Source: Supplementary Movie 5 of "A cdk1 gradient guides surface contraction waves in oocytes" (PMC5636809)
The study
The authors film oocytes of the bat star Patiria miniata going through meiosis and ask what drives the shape changes that pass over the cell surface, and what sets their timing and direction. They combine live imaging, drugs, physical manipulation and modelling.

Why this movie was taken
To follow the cell cycle regulator cyclinB in space and time in meiosis I. The oocyte expresses cyclinB-mEGFP, used as a reporter for cdk1-cyclinB; no drug treatment is mentioned. It is a single confocal view in an equatorial plane across the animal-vegetal axis, shown in pseudo-colour; no colour scale is printed. In this species the nucleus lies near the animal pole before it breaks down. Each frame is a 15 s average of a recording at 1.5 s per frame. The printed clock is mm:ss, from 00:00 to 61:45. The movie plays twice, the second time with contrast adjusted for the later stage, so colours cannot be compared between the two plays. No scale is given for the movie.

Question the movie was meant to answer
How is cyclinB distributed in the oocyte, and does its amount or distribution change during meiosis I?

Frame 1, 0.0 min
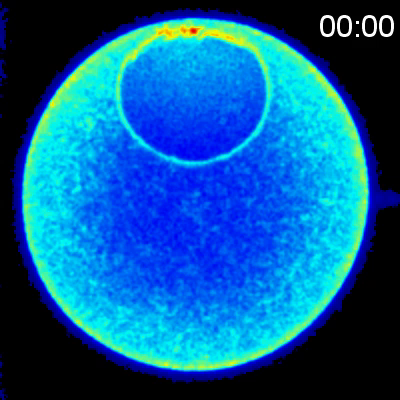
This oocyte is still in prophase of meiosis I, or only just leaving it: its giant nucleus, the germinal vesicle, is intact and lies against the animal cortex. In starfish, the hormone 1-methyladenine releases this arrest by activating cdk1-cyclinB. The kinase enters the nucleus, the envelope breaks down and a spindle forms near the animal pole. CyclinB is later degraded, cdk1 activity falls, and the oocyte extrudes its first polar body, around the time the surface contraction wave passes. The movie asks where cyclinB sits along the animal-vegetal axis and whether its level changes evenly or as a gradient, which could give the wave its timing and direction. The reporter shows cyclinB amount, not kinase activity.

CyclinB-mEGFP is now mostly cytoplasmic, and the nucleoplasm is dimmer than the cytoplasm flanking it, so bulk nuclear entry has not happened. A continuous rim marks cyclinB at or beside the nuclear envelope. The strongest signal lies in the thin, irregular layer between nucleus and animal cortex, where starfish oocytes keep their centrosomes; cyclinB may be concentrating there. The fading toward the cell centre probably owes much to light loss in yolky cytoplasm, and the same may contribute to the gradient inside the nucleus, so neither yet proves a cyclinB gradient.

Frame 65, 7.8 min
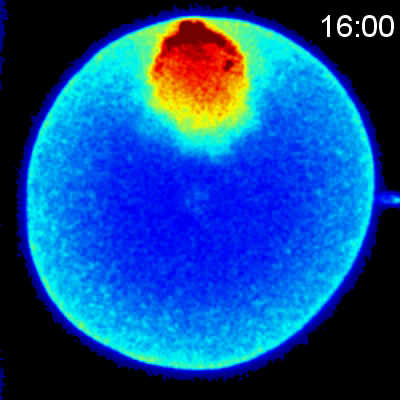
The oocyte has left prophase arrest: it imports cyclinB into the germinal vesicle, then dismantles the envelope. By 02:45 cyclinB is already higher in the nucleus than in the adjacent cytoplasm, and it climbs until about 09:00 while the cytoplasm dims, so the pool is mostly being moved, probably as active cdk1-cyclinB shifts the import-export balance.

From about 07:30 the nucleus shrinks, and by 10:45 a faint halo surrounds it. The halo widens by 13:15 although parts of the rim remain, which suggests the envelope leaks before it is lost, as in other starfish oocytes, where nuclear pores come apart before an actin shell ruptures the membranes (PMC7028370). At 16:00 the edge is ragged, the rim is mostly gone, and cyclinB is spreading into the animal cytoplasm. The nuclear region keeps contracting toward the animal pole, and from about 13:00 a small cyclinB-rich body at its side moves inward with it. In starfish oocytes a contractile actin network carries chromosomes this way (PMC5788506), but the body's identity is unknown.

The release so far lifts only the cytoplasm right beside the old nucleus above the vegetal periphery, an asymmetry that light loss alone would not create; farther round the flanks cyclinB is still slightly lower than at the vegetal side. The steep gradient inside the nucleus remains ambiguous.

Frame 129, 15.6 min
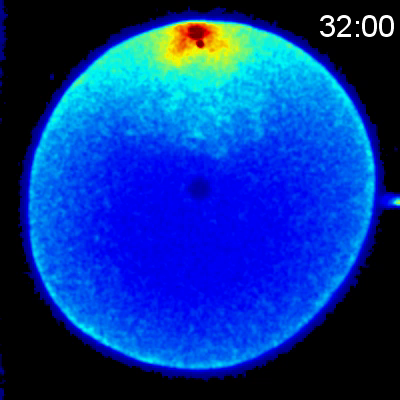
The oocyte has finished breaking down its nucleus and now acquires an animal-vegetal cyclinB gradient: spreading from the released pool keeps the animal flanks supplied while the vegetal half loses signal. The nuclear pool drains fastest until about 21:15, then more slowly. The animal flanks stay almost constant, whereas the vegetal periphery dims by about a third, so the flanks match it near 18:00 and clearly exceed it by 32:00. The cloud's deep margin barely moves as it fades, which suggests slow diffusion through the yolky cytoplasm and that dilution now adds to the shrinkage of the bright region.

CyclinB stays concentrated in a compact focus beside the animal cortex. The small cyclinB-rich body from the nuclear edge merges with this focus by about 20:00, and a similar round body, probably the same one, stands out just beneath it from about 25:30. This is where the meiosis I spindle forms, and cyclinB binds spindles and centrosomes in other cells, but nothing here marks microtubules or chromosomes.

The vegetal loss could be early degradation, bleaching or both; bleaching alone should not spare the animal flanks, unless inflow from the released pool offsets it. No surface contraction wave or polar body is evident yet.

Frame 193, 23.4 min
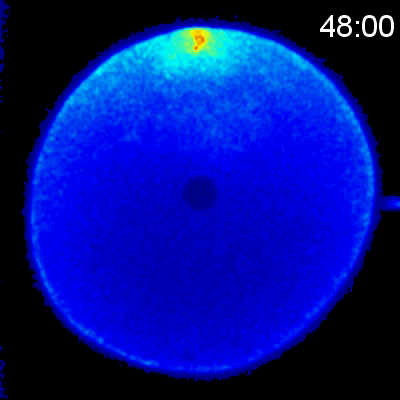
The oocyte is now losing cyclinB throughout the cell, most likely because the anaphase-promoting complex tags it for the proteasome as meiosis I ends. Both halves fade, so the animal pool is not simply spreading vegetally, but the vegetal side loses more: between 32:00 and 48:00 its periphery drops to about half while the animal flanks keep about two-thirds. The decline is gradual until about 42:00, then steepens. Bleaching may contribute, but at constant exposure it should neither accelerate nor favour one pole, so degradation probably dominates by the end.

The animal-vegetal gradient therefore becomes steeper in relative terms as its overall level falls. By 48:00 the vegetal periphery is reduced to a faint, thin rim, while the animal cytoplasm still holds clear signal. Earlier or stronger degradation vegetally could do this, as could continued supply to the flanks from the animal cap. If cdk1 activity follows, the vegetal side would cross any low threshold first, a possible directional cue for the wave.

The animal focus weakens from about 42:00, leaving a narrow, tapering structure that points inward from the cortex with the small round body at its inner tip, perhaps the spindle. No contraction wave or polar body is clear yet.

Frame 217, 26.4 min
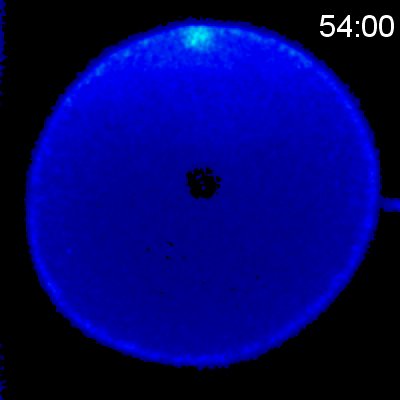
The oocyte is now removing most of its remaining cyclinB, and its vegetal half starts to change shape. The animal cloud collapses toward the pole. The vegetal side is by now so depleted that it falls more slowly, while the animal half is losing cyclinB at its fastest, so destruction appears to finish first vegetally. By 54:00 only a weak patch remains where the bright focus was. Spindle-region cyclinB therefore goes too, probably also through proteasomal degradation, though it outlasts the surrounding pool. Little signal is left, but the animal flanks still hold roughly three times the vegetal level.

The oocyte keeps its outline nearly constant until 53:00. By 54:00 the vegetal surface has moved inward, the cell is shorter along its axis and slightly wider, and the dark inclusion, probably an oil droplet left from injection, has shifted toward the animal pole. The animal surface moves much less, so drift alone does not explain this. It is probably the start of the contraction wave, with the vegetal cortex, where cyclinB fell lowest, contracting first; this fits the threshold idea but does not prove it. No polar body is visible yet.

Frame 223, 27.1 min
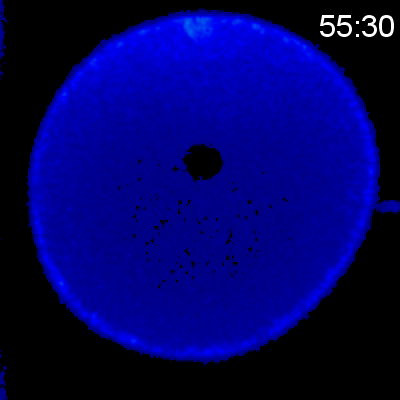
The oocyte is now carrying the contraction from its vegetal end toward the equator, squeezing cytoplasm toward the animal pole. The flanks below the equator draw in, the equator itself begins to narrow, the widest part of the cell moves animalward, and the earlier shortening partly reverses as the cell becomes slightly narrower and longer. The animal surface moves outward. The dark inclusion travels animalward steadily, farther than either pole, so whole-cell drift cannot account for its movement; it is probably carried by bulk flow. In other starfish oocytes, a band of cortical actomyosin, activated through Rho, drives such waves, but neither is labelled here.

CyclinB keeps falling as the wave advances. The animal patch, probably at the spindle, loses about half of its remaining contrast, and the animal cytoplasm around it dims, so degradation is far advanced there but not finished. The animal flanks still hold about twice the vegetal level. The vegetal interior drops to the display floor, which also makes the inclusion look larger. The wave therefore runs from low toward higher cyclinB, as a threshold model predicts. No polar body is visible yet.

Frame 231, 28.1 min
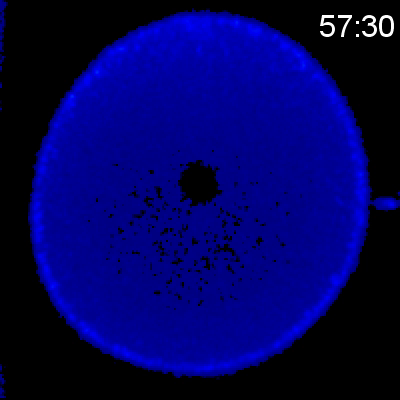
The oocyte's contraction has passed the equator and is now squeezing the animal half, so it drives cytoplasm back toward the vegetal pole. The equator reaches its narrowest near 56:45, the animal flanks flatten, and the animal surface keeps bulging outward until about 57:00, then moves in. The vegetal end rounds out and extends, and the widest level shifts vegetally. The dark inclusion pauses near 56:15-56:30, then reverses and accelerates vegetally, farther than either pole moves, so drift cannot explain it. This reversal supports a travelling band of contraction with relaxation behind it, rather than lasting vegetal contraction; Rho-driven actomyosin remains the likely but unlabelled motor. In other oocytes of this kind such cytoplasmic flow follows entirely from the cortical contraction (PMC6264906).

CyclinB continues to fall near the animal pole, and the probable spindle patch almost merges with its surroundings by 57:30. The wave thus enters the animal half as the last local enrichment fades, consistent with inhibition by cdk1 being lifted there last. The remaining signal is near the display floor, so any residual gradient is hard to judge. No polar body is visible yet.

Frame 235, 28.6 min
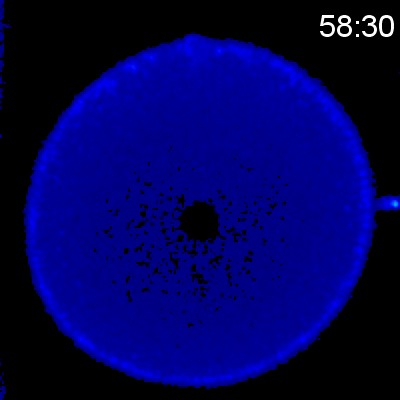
The oocyte's contraction is now converging on the animal pole, and the first polar body is probably starting to form there. The animal surface sinks inward and its flanks draw in, while the equatorial region widens and the vegetal end extends, leaving a rounder cell. The dark inclusion continues vegetally, still farther than the vegetal pole moves, though its steps shorten after 57:45. The return flow is therefore slowing, as expected if the wave is running out of surface to squeeze and the cortex behind it has relaxed.

From about 58:15 a small peak appears at the animal pole, over the former spindle patch, and it is distinct by 58:30. Its tip also moves inward, but slightly less than the shoulders beside it. In another starfish, tension falls at the top of the bulge and rises at its base (PMC3832532), so a locally softer cortex is plausible. Pressure from the wave is an unlikely cause, because calculated pressure gradients in starfish oocytes are too small to extrude a polar body (PMC6264906). No cleavage furrow is visible yet.

CyclinB keeps falling slowly in the animal half. A faint signal remains under the peak, but the wave reaches the pole with most of the reporter already gone, consistent with low cdk1 activity permitting contraction.

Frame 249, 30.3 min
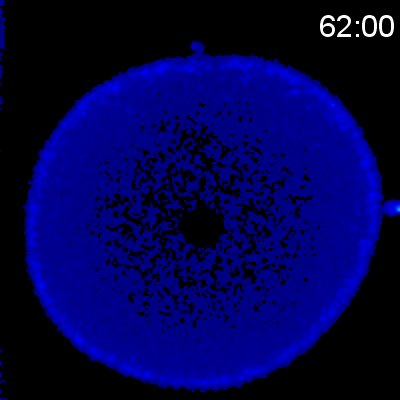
The oocyte is extruding its first polar body as the contraction wave dies out at the animal pole. The small peak becomes a rounded bud by 60:15. Its base then narrows to a thin neck by 62:00, so the earlier guess of a polar body now looks right. In other animal oocytes an actomyosin ring guided by the spindle is thought to pinch this bud; neither is labelled here, and complete separation cannot be judged. In starfish the bud still forms when myosin II inhibition weakens the wave (PMC6264906), so the two events can be separated.

The animal surface sinks quickly until about 59:45, while the bud's tip retreats roughly three-quarters as far, so the bud first stands out partly because the surface around it falls away. The surface then stops, and the inclusion's vegetal drift ends; later it moves slightly back animalward, probably as the animal cortex relaxes. The cell is left shorter and wider than at 58:30.

CyclinB keeps falling in the animal interior, which now reaches the display floor much as the vegetal side does. The animal-vegetal gradient is therefore nearly erased, and the faint rim left all round probably reflects shallow-depth visibility of residual reporter or background.

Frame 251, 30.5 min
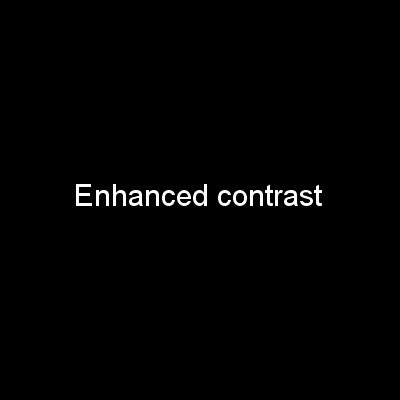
The oocyte is not shown in this interval: the first pass ends with the polar body budding, and a title card announces the same recording replayed with enhanced contrast. Nothing new about the cell can be read here, and the recording will restart from before the polar body formed rather than continue toward meiosis II.

The replay matters because the oocyte had destroyed so much cyclinB by the time its surface contracted that the remaining reporter sat near the display floor. It should show better whether an animal-vegetal gradient of cyclinB still existed as the wave travelled, and whether the spindle-region patch was really the last to go. Both bear on the idea that cdk1 inhibition of contraction lifts first at the vegetal pole. Brighter early frames will reflect the display setting, not more cyclinB, so only changes within the second pass will count.

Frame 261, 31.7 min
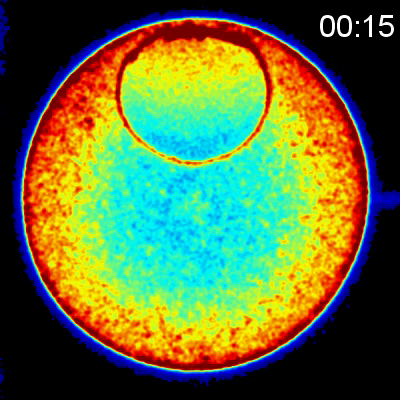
The oocyte is back at the start of the same recording, in prophase arrest or only just leaving it, with its germinal vesicle intact and most cyclinB still cytoplasmic. The higher signal reflects the display setting, not new synthesis.

With the weaker cytoplasmic pool now readable, cyclinB forms a broad peripheral shell all the way around the cell. It is only modestly higher beside the nucleus than near the vegetal pole, although the outermost layer and animal cap look saturated and cannot be ranked. This strengthens the view that the oocyte acquires its later animal-vegetal gradient during maturation, rather than starting with a steep one.

The signal falls toward the cell centre in both compartments, and the deep end of the nucleus is nearly as dim as the cytoplasm just beyond it. That favours depth-dependent light loss over a true gradient inside the nucleus. The unbroken perinuclear rim gives no sign yet of envelope breakdown.

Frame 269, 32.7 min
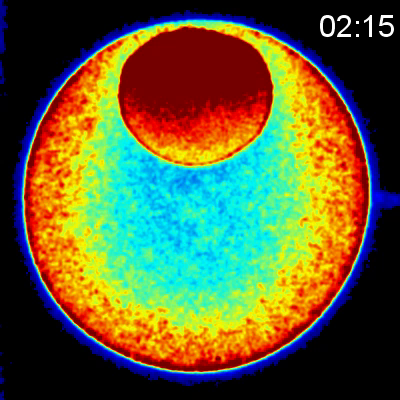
The oocyte is importing cyclinB into its intact germinal vesicle faster than the surrounding cytoplasm can be resupplied. CyclinB rises throughout the nucleus from the first frames: its animal part overtakes the flanking cytoplasm by about 01:15 and saturates the display by 02:00, and its deep end clearly exceeds the adjacent cytoplasm by then. The nuclear rim stays unbroken at the deep margin, which argues for transport through the pores rather than leakage. In other cells, phosphorylation by cdk1 speeds cyclinB import and slows export, which may sustain the rise.

The cytoplasm beside the nucleus dims, and the layer beneath the animal cortex goes from saturated to depleted, while the vegetal periphery barely changes. So the oocyte briefly has a reversed cytoplasmic gradient, lowest near the animal pole, consistent with slow diffusion and local withdrawal. An animal-high gradient can therefore arise only after this, once the nucleus returns its cyclinB or the vegetal side loses its own. The early bright layer I linked to centrosomes was probably at least partly a mobile or perinuclear pool that has since entered the nucleus.

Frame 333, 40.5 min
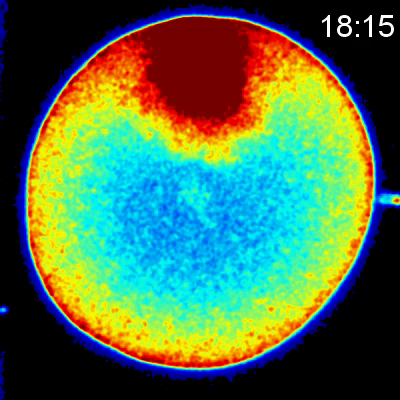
The oocyte fills its nucleus with cyclinB, then lets the nuclear envelope leak and fail, beginning to turn the cytoplasmic gradient around. Up to 07:30 the nuclear edge stays crisp, and the cytoplasm keeps dimming, mostly beside the nucleus and along the flanks and only slightly at the vegetal periphery. Import therefore probably draws on much of the cell, most strongly nearby.

Between 07:30 and 10:15 the nucleus narrows and the cytoplasm beside and above it brightens, while only a thin halo forms at its deep face. Leakage thus starts at about 09:00; in starfish, pore disassembly makes the envelope leaky before it ruptures (PMC7028370). The strong animal-side rise may reflect more leakage there, less volume to fill or shallower imaging. By 15:30 the edge is ragged, and by 18:15 a broad slope runs into the cytoplasm. Nuclear release has raised the cytoplasm next to the animal pole well above the vegetal periphery, but the animal flanks farther out only match the vegetal side, and the equator is lowest. The gradient is thus reversed close to the pole and not yet across the cell. The nuclear core is saturated, so its shrinking bright area cannot measure true contraction.

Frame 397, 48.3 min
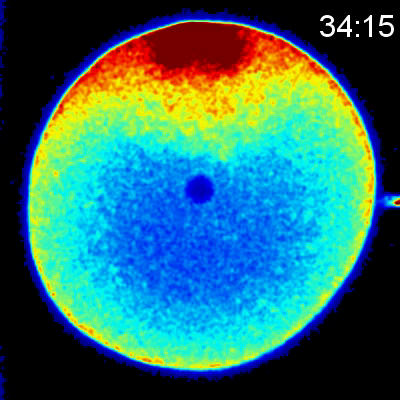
The oocyte feeds its released nuclear cyclinB into the animal half while losing it from the vegetal half, so a gradient now forms across the whole cell. The old nuclear pool shrinks from a deep plug to a shallow cap by about 29:00, then changes slowly. The animal flanks hold almost steady until about 26:15-29:00, then dim slightly. The cloud's deep margin hardly advances, consistent with slow diffusion through yolky cytoplasm.

The vegetal periphery dims steadily, by about a third, and passes from above the equator to below it by about 30:00. With the nucleus already broken down, import can no longer explain this, which leaves slow degradation, bleaching or both. Spreading from the cap probably masks some loss in the animal flanks. The oocyte thus builds much of its animal-vegetal gradient by vegetal loss, not by release alone.

The dark inclusion enlarges from about 25:30, replacing a faint blur near the cell centre, so it is probably an oil droplet drifting into the focal plane. It is not the small cyclinB-rich body beneath the animal cap, which lies far from it. The cap is saturated, hiding any spindle. The animal surface settles slightly inward, but no contraction wave appears.

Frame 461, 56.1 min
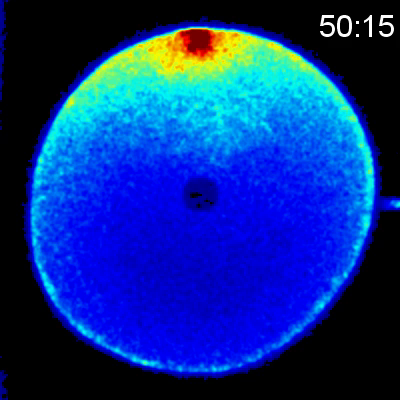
The oocyte now shifts from slow to rapid cyclinB loss, as expected if the anaphase-promoting complex becomes more active as meiosis I ends. Until about 39:30 cyclinB fades gently in both halves; the loss becomes clearer by 42:15 and steep from 45:00. Bleaching at constant exposure should not accelerate like this, so degradation probably dominates the late phase.

Every region falls, but not in step. The vegetal periphery drops below half of its 32:00 level by about 46:30 and loses cyclinB fastest near 48:00; the equator reaches half at about 49:30 and is losing fastest at about 50:15, when the animal flanks are still speeding up. The oocyte thus clears cyclinB in a graded vegetal-to-animal sequence rather than lowering a fixed gradient evenly. Vegetal degradation could start earlier, a similar amount could be removed everywhere from unequal starting levels, or the animal cap could keep resupplying its surroundings. If cdk1 activity follows, contraction would be released vegetally first.

The animal cap narrows to a compact patch at the cortex, probably the spindle region, which remains saturated at 50:15 while its surroundings fade. The animal surface settles slightly inward, but no travelling contraction is evident, so cyclinB loss is well advanced before the wave.

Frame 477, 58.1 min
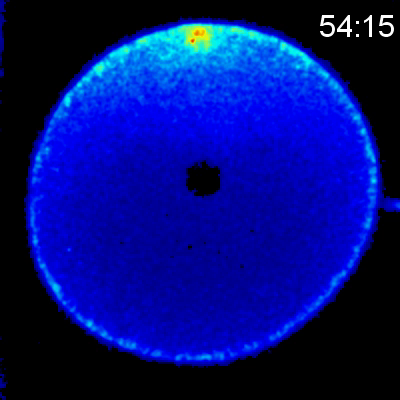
The oocyte begins its contraction wave while cyclinB is still being destroyed, with a clear animal-vegetal gradient remaining at that moment: the animal flanks hold roughly three times the vegetal level. The vegetal surface holds almost still until about 53:00, starts inward by 53:30 and has moved clearly by 54:15. The animal surface then moves slightly outward and the dark inclusion shifts animalward by more than that, so cytoplasm is being pushed toward the animal pole.

CyclinB in the animal half falls steadily throughout, and at its fastest, whereas the vegetal periphery changes little from 52:15. The vegetal side has lost about nine-tenths of the signal it can lose by then, so it has nearly reached its minimum, or mostly background, before contracting there. This order fits early release from cdk1 inhibition, but does not show causation.

The cortical patch leaves saturation and shrinks to a small, spotted structure, probably the spindle region. It still outshines its surroundings, supporting late local loss rather than protection.

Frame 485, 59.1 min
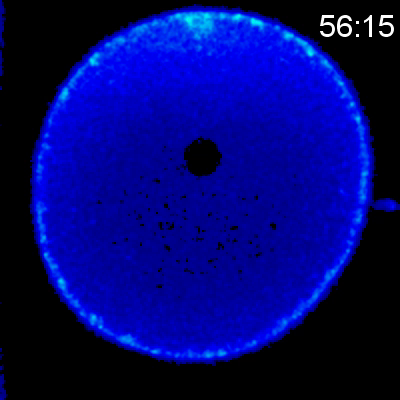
The oocyte is carrying its contraction from the vegetal flanks through the equator while it destroys most of the cyclinB left in its animal half. The vegetal surface finishes moving inward by about 55:15 and then barely moves, while the animal surface moves outward throughout. The equator begins to narrow at about 54:30 and narrows fastest from 55:30 to 56:30, as expected if the contracting band arrives there later. The dark inclusion moves animalward farther than the poles, then slows by 56:15, so the push toward the animal pole is fading.

CyclinB falls fastest in the probable spindle patch, which loses its bright spots by 55:00 and stands only modestly above its surroundings by 56:15. Incoming vegetal cytoplasm might dilute the animal pool, but the patch fades in place, favouring degradation. The rim stays about constant at the equator and vegetal side, where it is now similar and may be mostly background. When the equator starts to narrow, its cyclinB is down to about a tenth of the removable signal it held at 32:00, close to the fraction left vegetally when contraction began there. That is what a fixed low threshold would produce, though one cell cannot show it. A shallow animal-high gradient remains.

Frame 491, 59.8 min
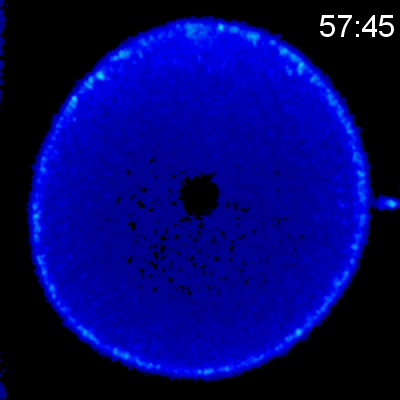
The oocyte's contraction has crossed the equator into the animal half, reversing the cytoplasmic flow while the cortex behind relaxes. The dark inclusion nearly stalls until 56:45, then accelerates vegetally and travels farther than the vegetal pole. The animal flanks are already narrowing by 56:30, as the flattened vegetal flank rounds out and the vegetal end starts to extend, whereas the animal surface sinks clearly only after 57:15. Contraction of the animal flanks and relaxation of the vegetal cortex thus begin together, so neither can be called the sole trigger of the return flow. In starfish oocytes a contracting band moving toward the animal pole is enough to account for such a reversal (PMC6264906).

CyclinB keeps falling in the animal cytoplasm, but the higher contrast shows a shallow animal-high gradient still present at 57:45. The probable spindle patch fades yet remains just distinguishable. Contraction apparently needs cyclinB to be low rather than absent, though this reporter cannot show local cdk1 activity. The vegetal interior changes little.

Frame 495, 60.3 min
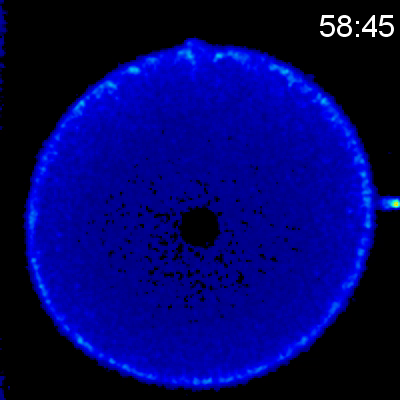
The oocyte is finishing its contraction at the animal pole and starting the outgrowth that the first pass showed becoming the polar body. The animal surface sinks and the equator widens while the vegetal end extends. The dark inclusion still moves vegetally, farther than either pole, but in shortening steps, so the return flow is slowing. A slight point over the former spindle patch at 58:15 becomes a clear peak by 58:30; it sinks less than the shoulders beside it. Local softening of the cortex at the bulge, measured in another starfish (PMC3832532), could let it stand out, while calculated pressure gradients during the wave are too small to push it out (PMC6264906).

Proteolysis probably continues throughout. Signal at the display floor spreads animalward while the inclusion moves vegetally, so transport alone cannot explain the loss. The spindle patch breaks into a small spot and a faint inward streak, perhaps a spindle remnant, and the peak itself is dim. Only a weak animal-high gradient remains, so the cortex here contracts with cyclinB nearly gone.

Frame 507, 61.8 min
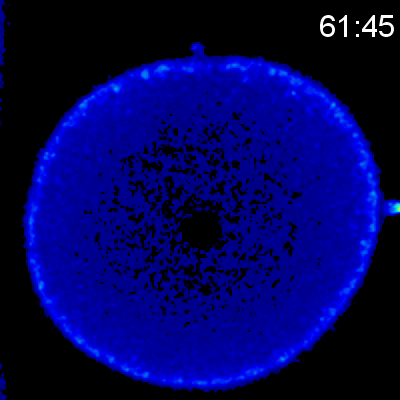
The oocyte is extruding its first polar body while it clears the last detectable animal-vegetal cyclinB gradient. The animal surface sinks until about 60:00 and the bud's tip retreats somewhat less, so the peak becomes a rounded bud; once the surface stops, the bud grows no taller and its base narrows to a thin neck by 61:45. The dark inclusion stops moving vegetally around 60:15 and drifts slightly back, as expected if the wave is spent and the animal cortex is relaxing.

The faint streak under the bud, perhaps a spindle remnant, is last clear at 59:15 and lost by 60:15. Signal at the display floor keeps spreading animalward after the flow stops, so degradation, perhaps with some bleaching, continues. It now surrounds the inclusion almost evenly, leaving mainly the all-round rim. The oocyte has thus carried its animal-high gradient through most of the wave and lost it only as the polar body forms, though separation of the bud is not resolved.

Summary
The starfish oocyte leaves prophase by moving cyclinB into its germinal vesicle; with cdk1 it forms the kinase that drives meiosis I. Import is visible by about 00:30 and peaks near 09:00, while the cytoplasm dims. The nucleus shrinks from about 07:30, leaks from about 09:00 and breaks down by about 16:00-18:00. Because it lies against the animal cortex, it releases its cyclinB there. Slow spreading then keeps the animal flanks supplied while the vegetal side dims by about a third, and together these produce an animal-high gradient. CyclinB loss steepens after about 42:00, probably through APC-driven proteolysis, and runs in sequence: it is fastest near 48:00 vegetally, 50:15 at the equator and 52:00-54:00 toward the animal pole.

The vegetal surface starts contracting at about 53:15-53:30. The contraction begins narrowing the equator at about 54:30 and the animal flanks by about 56:30, and converges on the animal pole by 58:30. Cytoplasm flows animalward, then back. A bud, most likely the first polar body, emerges from 58:15 and has a thin neck by 61:45. The wave thus travels from low toward higher cyclinB, consistent with contraction following release from cdk1 inhibition. Kinase activity and actomyosin are not labelled here; companion recordings of other oocytes show myosin II and active Rho as a cortical band moving the same way.

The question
The movie clearly answers the question in qualitative terms. CyclinB starts mostly cytoplasmic (00:00, 00:15), concentrates in the nucleus, and after breakdown forms an animal-vegetal gradient with a focus at the animal cortex. Total signal then falls strongly. The animal flanks hold about 1.4 times the vegetal level at 32:00 and roughly three times at 50:15-54:00, about twice at 55:30, and the difference is nearly gone at 62:00. These comparisons hold within each play, whose displays differ only by a constant gain.

It answers only partly in quantitative terms. Light loss with depth, saturation, possible bleaching and one optical plane prevent true concentrations or degradation rates from being read. The reporter shows amount, not cdk1 activity, and one untreated cell cannot show that the gradient directs the wave.

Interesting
First, cyclinB clearance and contraction run in the same order. The removable signal falls to a tenth of its 32:00 level at about 52:15 vegetally, 54:45 at the equator and 56:30 beside the animal pole, and each region contracts at about that time or shortly after. This suggests a fixed low threshold. I am confident of the order, less so of the threshold. Displacing the nucleus, or imaging a cdk1 activity sensor with the wave, would test it.

Second, import briefly reverses the cytoplasmic gradient: by about 02:00 the layer beneath the animal cortex is depleted while the vegetal periphery barely changes. This suggests import outpaces diffusion. Later, vegetal loss as well as nuclear release builds the animal-high gradient. I am fairly confident. Photobleaching recovery would measure mobility, and blocking the proteasome would separate degradation from bleaching and spreading.

Third, a cortical focus, probably the spindle region, keeps cyclinB above its surroundings through most of the wave, and a small cyclinB-rich body that appears at the nuclear edge near 13:00 probably joins it. Spindle binding could delay destruction or merely start from a higher level. I am confident of the persistence, less so of the cause or the body's identity. Microtubule and chromosome markers, and removing the spindle with nocodazole, would help.

The bud first stands out partly because the surrounding surface sinks more than its tip, but polar bodies still form in starfish when myosin II inhibition weakens the wave (PMC6264906), so the wave is probably not what extrudes it.

